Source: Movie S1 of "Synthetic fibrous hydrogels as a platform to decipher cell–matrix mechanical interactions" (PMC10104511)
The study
The authors embed human adipose-derived mesenchymal stem cells (hASCs, from patients) in 3D in a synthetic fibrous hydrogel made of polyisocyanide (PIC) polymers. They use microscopy and rheology to study how cells and the surrounding matrix act on each other mechanically, varying the gel's stiffness and its density of cell-adhesive peptide.

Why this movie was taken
It is part of the basic description of hASC behaviour in the main gel used, PIC Short RGD+ (short polymers, 1 mg/mL, high density of the adhesive peptide GRGDS; a soft gel, shear modulus about 45 Pa without cells). No drug treatment is mentioned. Single-panel bright-field time lapse, with no fluorescent marker shown. The clock at top left is hours:minutes and runs from 00:00 to 24:00; 145 frames, so about 10 min per frame if evenly spaced. The paper does not state how long after embedding 00:00 is. Scale bar 200 µm.

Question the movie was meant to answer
What do the shape and position of hASCs embedded in this gel do over 24 h, and, if they change, when and in how many cells?

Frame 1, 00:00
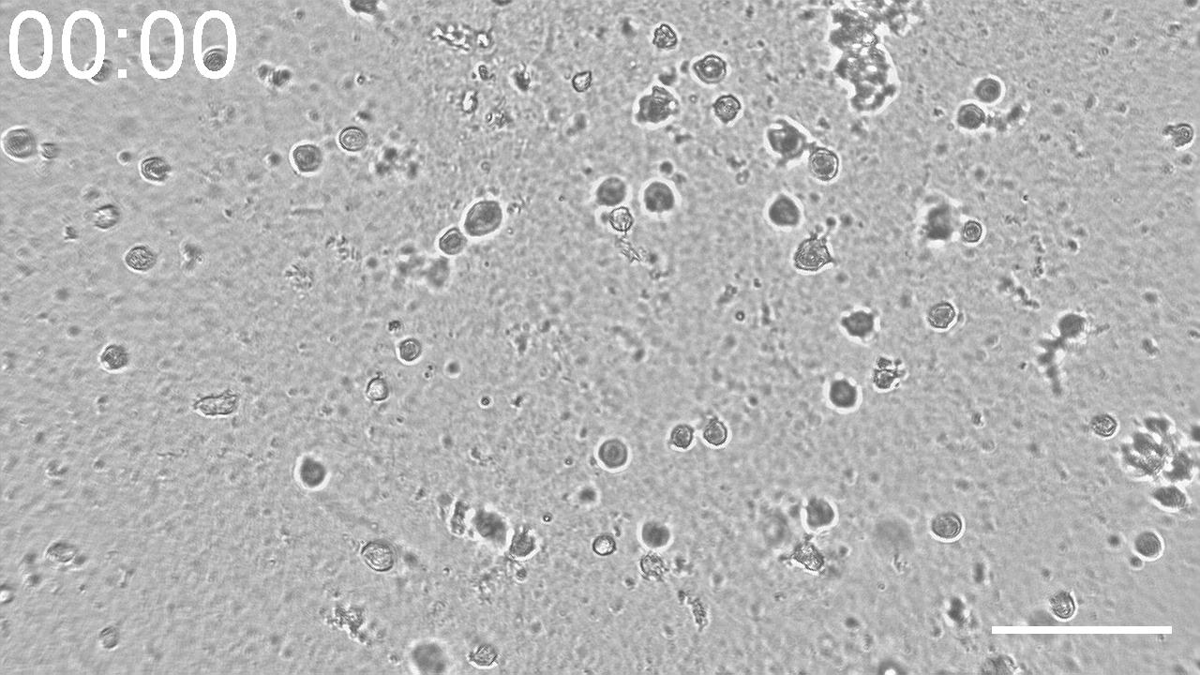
Human adipose-derived stem cells sit suspended in three dimensions in a soft synthetic fibre network, and at this moment most have not yet spread. PIC polymers bundle into fibres when warmed, giving a porous gel that, like collagen or fibrin, stiffens when strained. The GRGDS peptides on the polymers are ligands for integrins, so a cell can anchor, polymerise actin into protrusions and pull on the fibres with actomyosin. Known work on such gels suggests that this pulling could stiffen and remodel the matrix, which in turn would support spreading. PIC is not cut by proteases, so remodelling can only be physical (PMC9073832), and cells probably extend by squeezing through and displacing fibres. The movie asks whether, when and in how many cells this happens.

Of the several dozen cells, at varied depths and mostly separate, nearly all are round, roughly 25–35 µm across, as expected after detachment from culture, when cortical tension dominates and adhesions are few. A few, mostly near the centre, already have angular outlines or short points, possibly first protrusions, though blebs or attached debris could look similar. The irregular granular clumps are probably debris or dead-cell aggregates. Bright field cannot resolve fibres or adhesions, but the many small specks embedded in the gel can act as markers: if cells pull, nearby specks should move.

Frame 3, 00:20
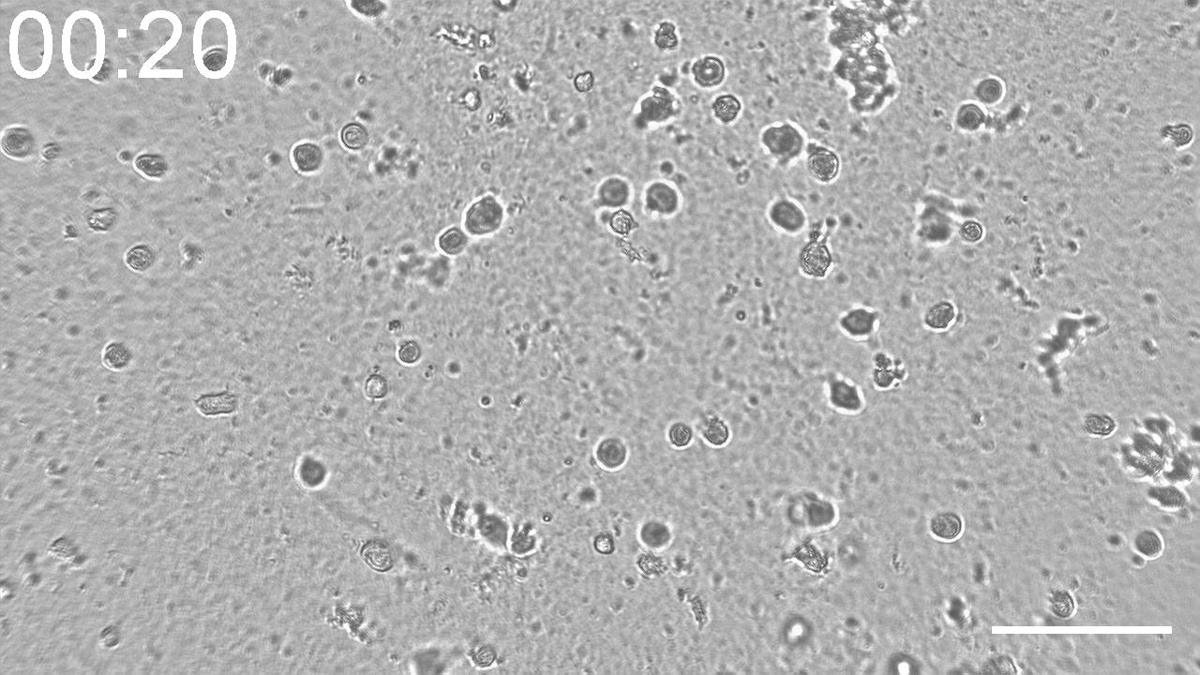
A minority of cells are starting to break their round symmetry, while the population as a whole stays round and in place. The clearest case is a cell right of centre that was nearly round at 00:00; it has a diamond outline by 00:10 and keeps it, with blunt points at opposite ends, at 00:20. Its already angular neighbour just above has drawn out into a lens shape, and another cell further up has become oval.

Opposed points suggest that actin-driven protrusions have found RGD-bearing fibres on two sides and are held under tension, though adhesion and force are not visible here. The speed, within 10 minutes, fits actin remodelling better than growth.

These early shapes are not all stable: one granular cell nearby lost its side corner and narrowed, and a small pointed cell near the top rounded up. Some of the points noted at 00:00 were therefore transient, probably exploratory protrusions or blebs. No cell has clearly migrated.

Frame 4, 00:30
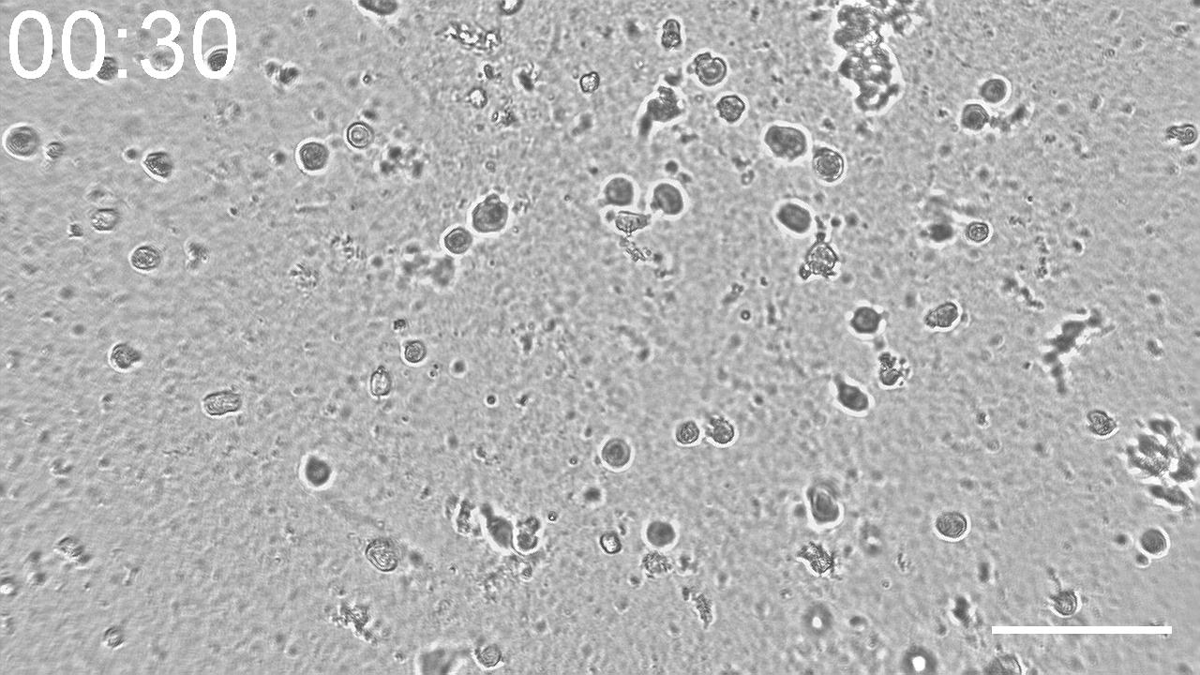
Early spreading is proceeding as trial and error: individual hASCs extend and withdraw protrusions within 10 minutes, while most of the population stays round. The lens-shaped cell right of centre has pulled back to a nearly round body with short stubs. The diamond-shaped cell below it has lost its blunt lower point and become a teardrop, with one process tapering up and to the left. This weakens my earlier suggestion that their opposed points were held under tension; any adhesions there were probably short-lived.

Other cells are only now breaking symmetry. The longest protrusion, about 25 µm, comes from the irregular cell in the upper centre, and the smooth round cell above it has developed its first notch. A granular cell above the lens-and-teardrop pair has put out several short projections at its base, and another, beside the two round cells near the upper centre, has gone from round to wedge-shaped. Several projections at once suggest that the cell is probing in many directions before one contact dominates, though blebbing is also possible.

The whole field shifts by about 5 µm together, which is drift of the gel or stage, so no migration is evident.

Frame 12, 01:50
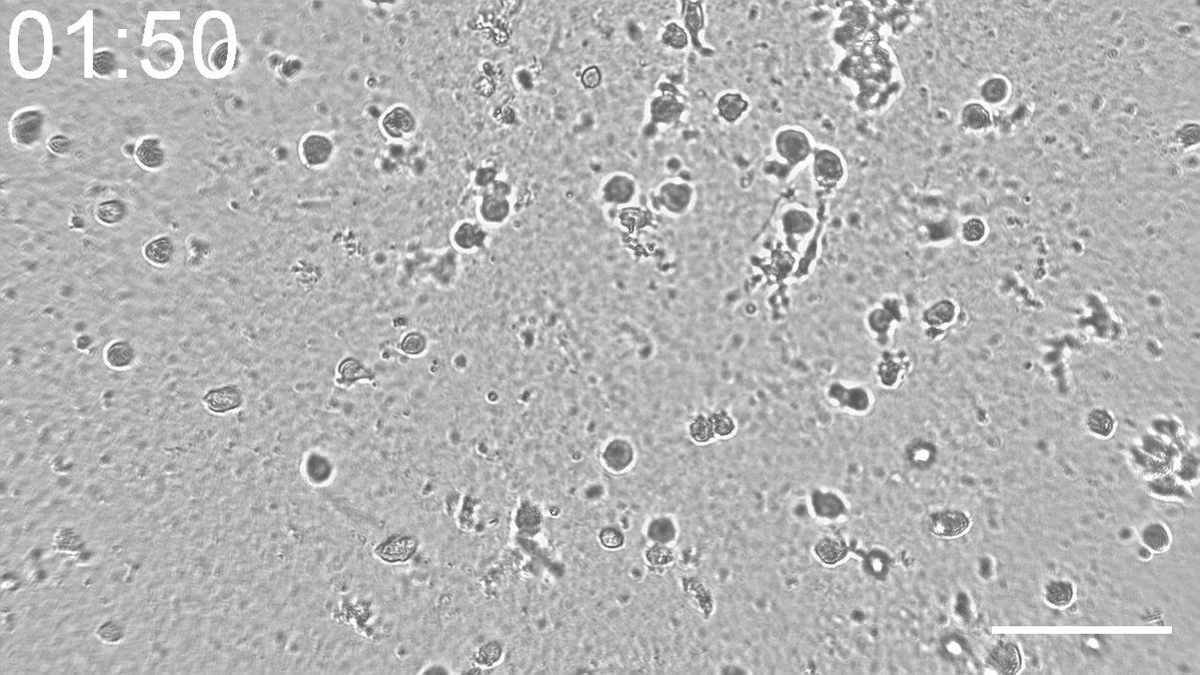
A small group of hASCs is now making longer-lasting processes, while most cells stay round, and one cell shows the first clear translocation. The smooth round cell near the upper edge, notched at 00:30, becomes lobed by 00:40 and elongated by about 01:10. Its body then moves up past its granular neighbour, roughly 60 µm in an hour, until it is partly out of view, leaving a bent tail behind. That looks like a cell squeezing its body through the pores behind a leading process, probably pulling on integrin–RGD contacts ahead.

The granular cell right of centre, which had short projections at 00:30, reshaped by 01:00. By 01:50 a slender dark process runs along the cell above it, though crowding hides which cell owns it.

Not every shape change is spreading. The teardrop cell became two-lobed by about 01:10 and has stayed so, suggesting a constricted bulge, a large bleb or a body squeezing through the network; division cannot be confirmed. On the left, one cell extended short corners and another became lemon-shaped.

Refractile bodies are drifting past at similar rates, probably passively. One now overlaps the oval cell at lower right, so its elongation is doubtful. The branched dark "debris" at right also changed form: a cell has come away from it, leaving a static granular part.

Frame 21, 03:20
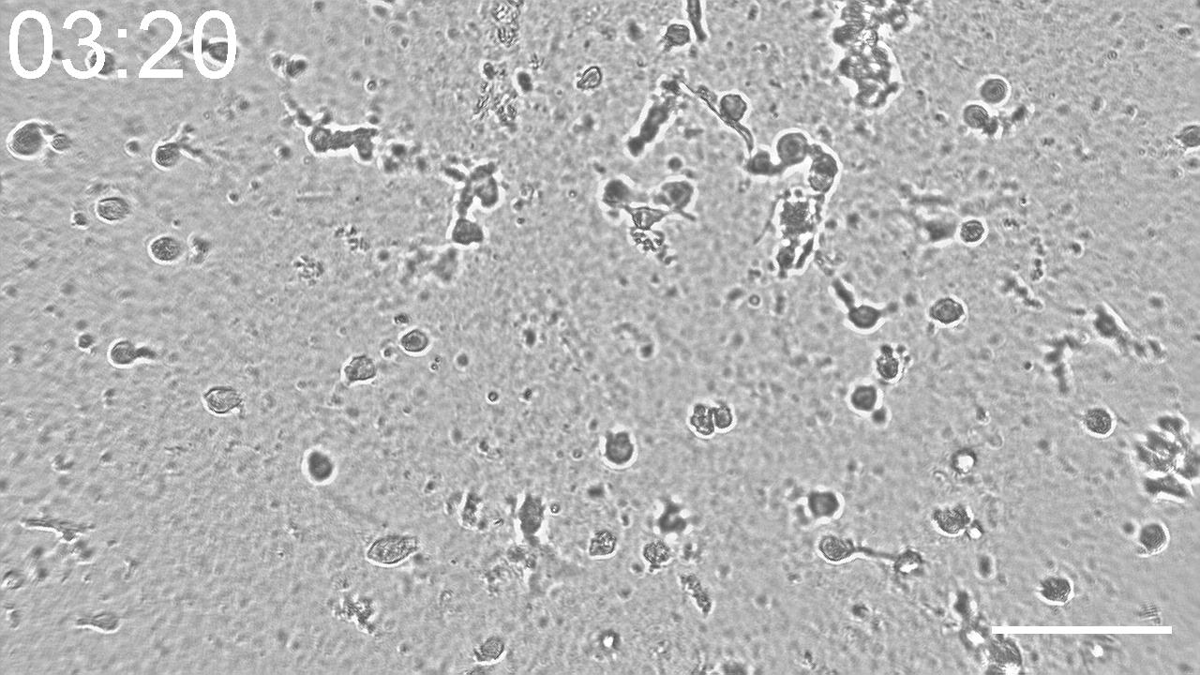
Spreading has moved from short-lived probing to longer processes in about a third of the hASCs, and the gel itself is now being drawn in. Specks on the two sides of the main cell cluster have converged by roughly 12 µm since 00:40, about half of it in this interval. Actomyosin pulling on the fibres through integrin–RGD contacts is the likely cause, although slow settling of the gel could add to it.

The granular cell right of centre shows the spreading sequence: it contracts to a compact body with short opposite points by 02:40, then sends one process up and to the left that keeps growing, reaching about 35 µm by 03:20. At roughly 1 µm/min, this fits actin-driven extension through the pores. Two cells on the left also grow processes, one of them forked.

In the upper centre, cells elongate and touch, so round cells now form chains. The long curved strand joining two of them is different: it appears at full length, about 150 µm, between 02:00 and 02:10. That is far too fast for growth, so it probably drifted or moved into focus.

The two-lobed cell drew in its lobe by about 02:20, so it was a bulge, not a division. At lower right, the tether from a cell lengthens as its attached refractile body drifts away, so it may be partly passive stretching. The cell at right that left its debris keeps reshaping, so it is alive.

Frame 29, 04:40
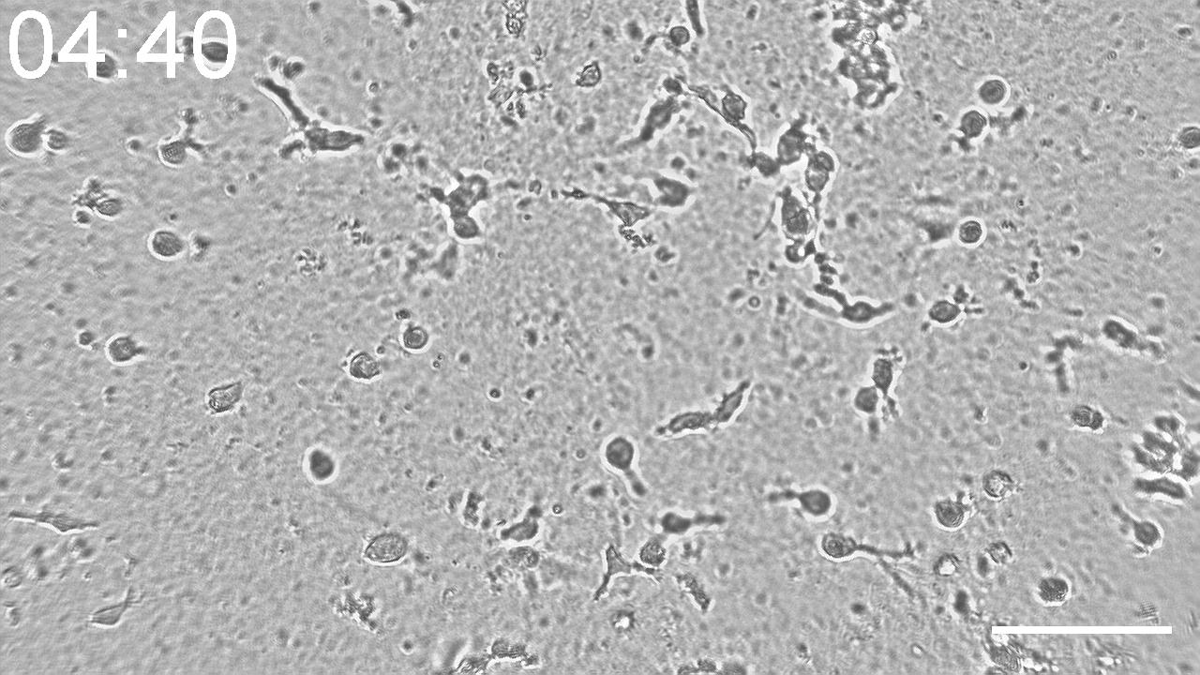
Spreading now recruits many previously round hASCs at once, and polarised shapes are becoming common. Near the centre, a compact granular pair starts to draw out by 03:50 and forms a spindle-like chain about 115 µm long by 04:40. The round cell beside it puts out a small bud around 04:00 that becomes a roughly 30 µm process by 04:30. As they do so, gel specks beyond their lower-left side move about 4 µm toward them, so these cells are probably already pulling on the matrix. Nearby, others extend single processes and one granular cell becomes branched. This staggered onset suggests that each cell crosses its own threshold, probably when integrin–RGD contacts hold against actomyosin pull.

The first process of the cell right of centre meets a strand from the main cluster by about 04:00, and the cell has gained a second, opposite process, so it is now bipolar with its body almost in place. In the upper centre, a long process reaches toward the left-hand cluster, though it may belong to a former round neighbour.

At lower right, the tether persists and forks after its refractile body moves off, so it is more likely a real process than passive stretching. Many cells on the left stay round or only briefly pointed; one lone cell there withdraws by 04:20 the process it had at 03:20.

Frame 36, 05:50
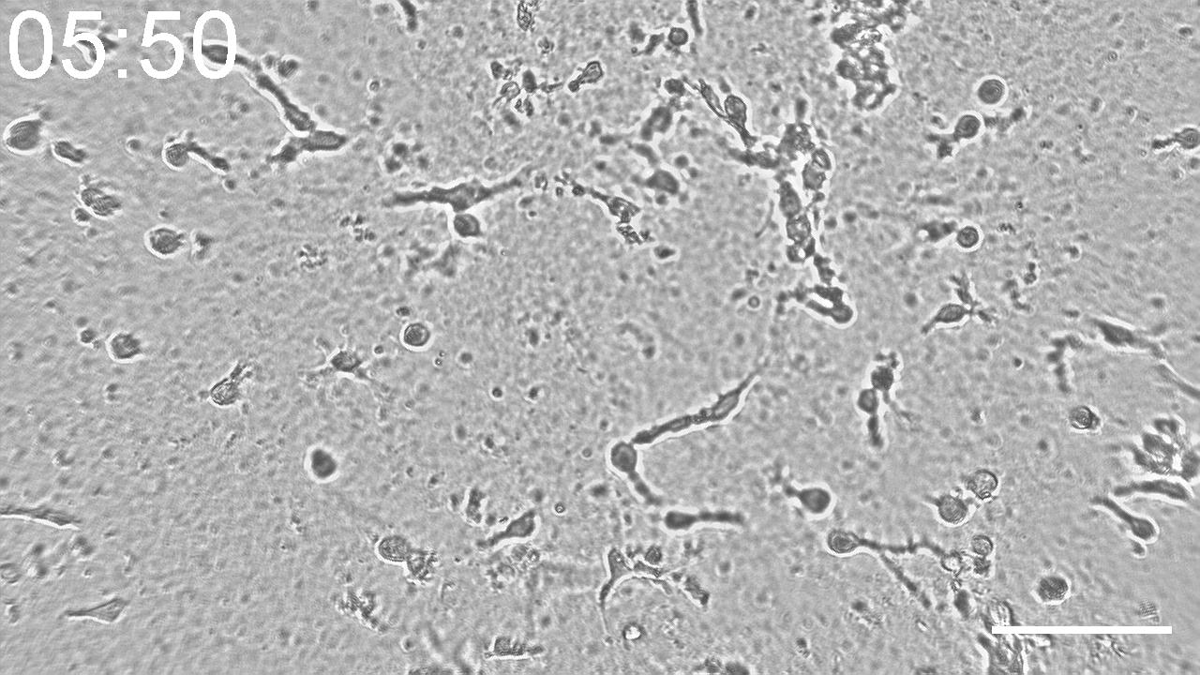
Spreading now gives many hASCs long, persistent shapes, brings neighbours into contact and draws in the gel around them. The spindle-like chain near the centre lengthens from about 115 to 155 µm, and its lower end reaches the adjacent round cell by about 05:30. Gel specks beyond that end move another 3–4 µm toward it, about 11 µm in all, consistent with actomyosin pull along the spindle's axis. The round cell's own process extends toward the next neighbour, forming a line of cells. In the upper left-centre, a compact clump draws out into a bipolar shape of nearly 150 µm above a still-round cell. At lower right, the forked process keeps growing, now reaching other round cells. Such lines could follow fibres aligned by pulling, but proximity would also explain them.

New recruits use different routes: one previously round cell left of centre becomes star-shaped with several thin processes, and one at right becomes a branched spindle.

Polarity remains reversible. The bipolar cell right of centre withdraws its newer process by about 05:20, leaving a blunt, folded body slightly nearer the chain; that adhesion probably failed or was released. The lone left-hand cell extends again around 05:00 on the same side as before, and withdraws again by 05:50. Several of its neighbours remain round, and no sustained migration is clear.

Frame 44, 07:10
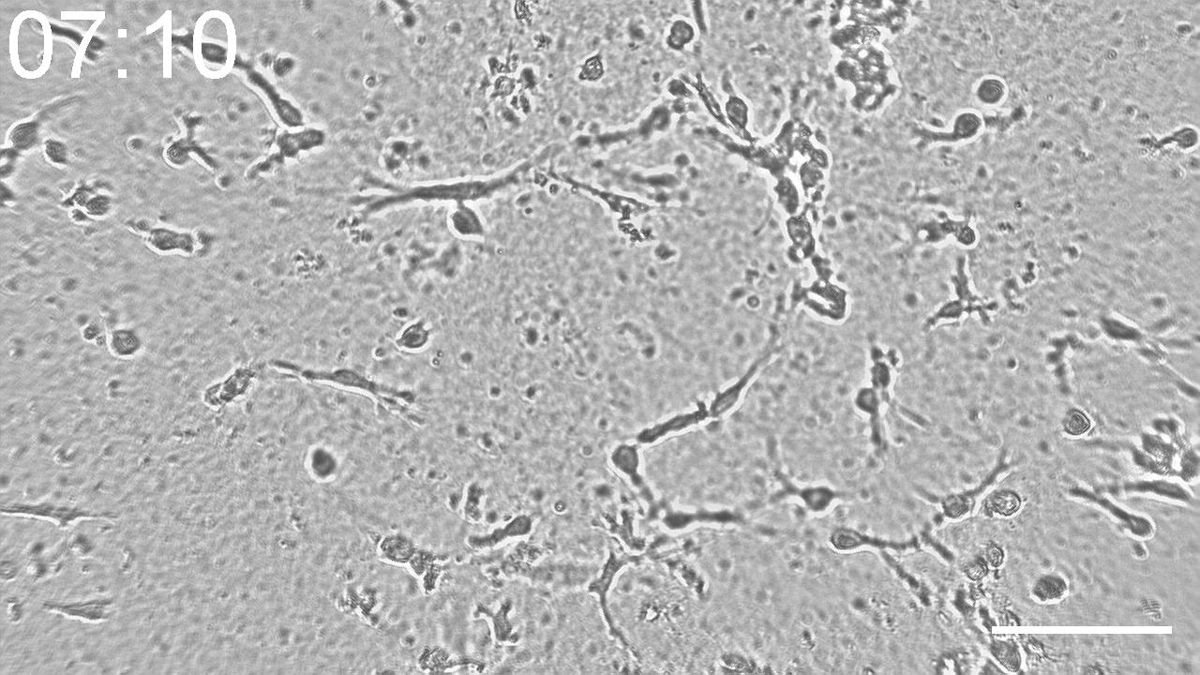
The hASC population is shifting from exploratory branching to long, polarised shapes, and processes are increasingly bridging neighbours. The star-shaped cell left of centre shows how: it loses most of its thin side processes by 06:30 as opposed ones lengthen, becoming a spindle of about 160 µm by 07:10. Probably the best-anchored contacts win, with actomyosin tension along that axis suppressing the others.

The central chain extends upward, almost to the granular cluster by 07:10. The bipolar cell in the upper left-centre lengthens at both ends, its right process approaching the cluster side. Fibre alignment could guide both, but bright field cannot distinguish this from proximity.

Previously lagging cells now join in. On the left, one forms a bulge around 06:30 and is elongated by 07:10, another branches, and a third sends out a thin process. At lower right, two roundish cells extend or add long processes. Bodies mostly stay put, and several cells remain round, so onset still varies widely.

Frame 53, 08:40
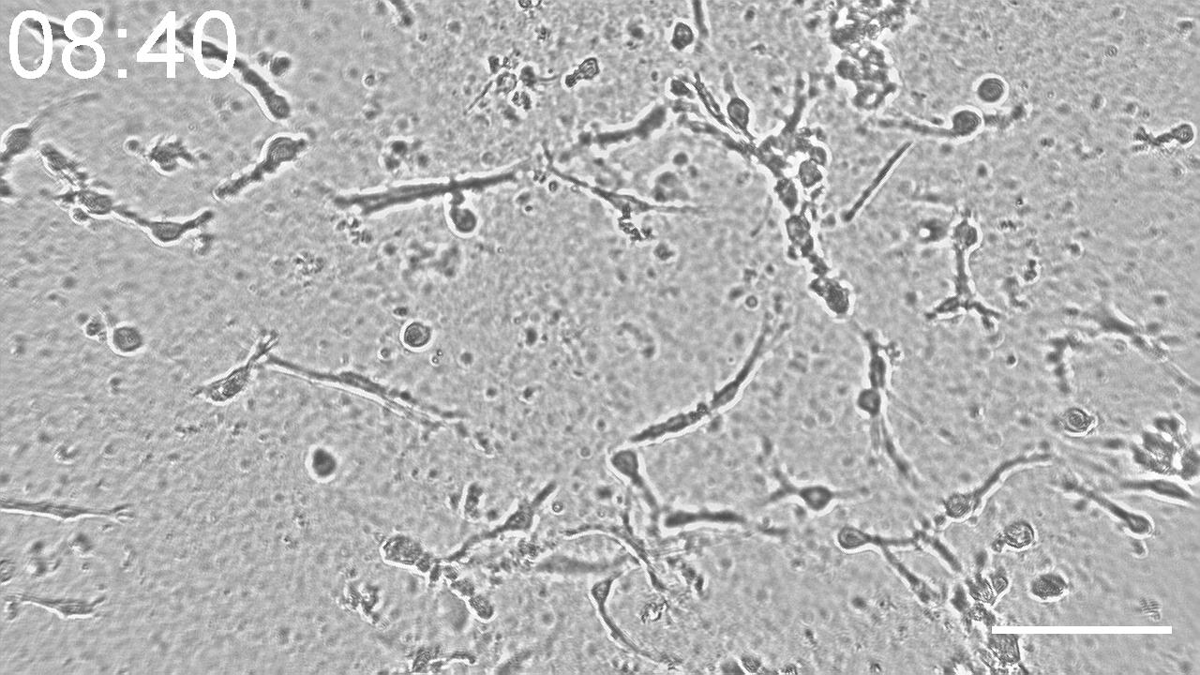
The hASCs are strengthening selected axes rather than adding branches, and neighbours are linking into longer lines. The best example is in the upper left: an irregular cell touching the tube-shaped one loses its side corners as one process lengthens from about 07:40, separates from its neighbour, and is a smooth elongated cell by 08:40. Just below, the lemon-shaped cell trades blunt bulges for opposed processes and joins two neighbours in a chain. This supports the earlier idea that tension along the best-anchored axis suppresses competing protrusions, though force within these particular cells is not measured.

The left-centre spindle grows at its far end to over 200 µm, while a granular neighbour extends a process to its near end. Right of centre, another spindle lengthens toward the cluster, whereas the central chain's upper tip has pulled back slightly, so that bridge was not secured. Gel specks beyond the central chain's lower end also slip back by about 3 µm, so its pull on the matrix is easing.

Failure continues too: the lone round cell on the left makes a third attempt on the same side around 07:40–08:00 and withdraws it by 08:40, and a branched cell collapses. A straight needle appearing at full length between 07:40 and 07:50 is probably debris or something entering focus.

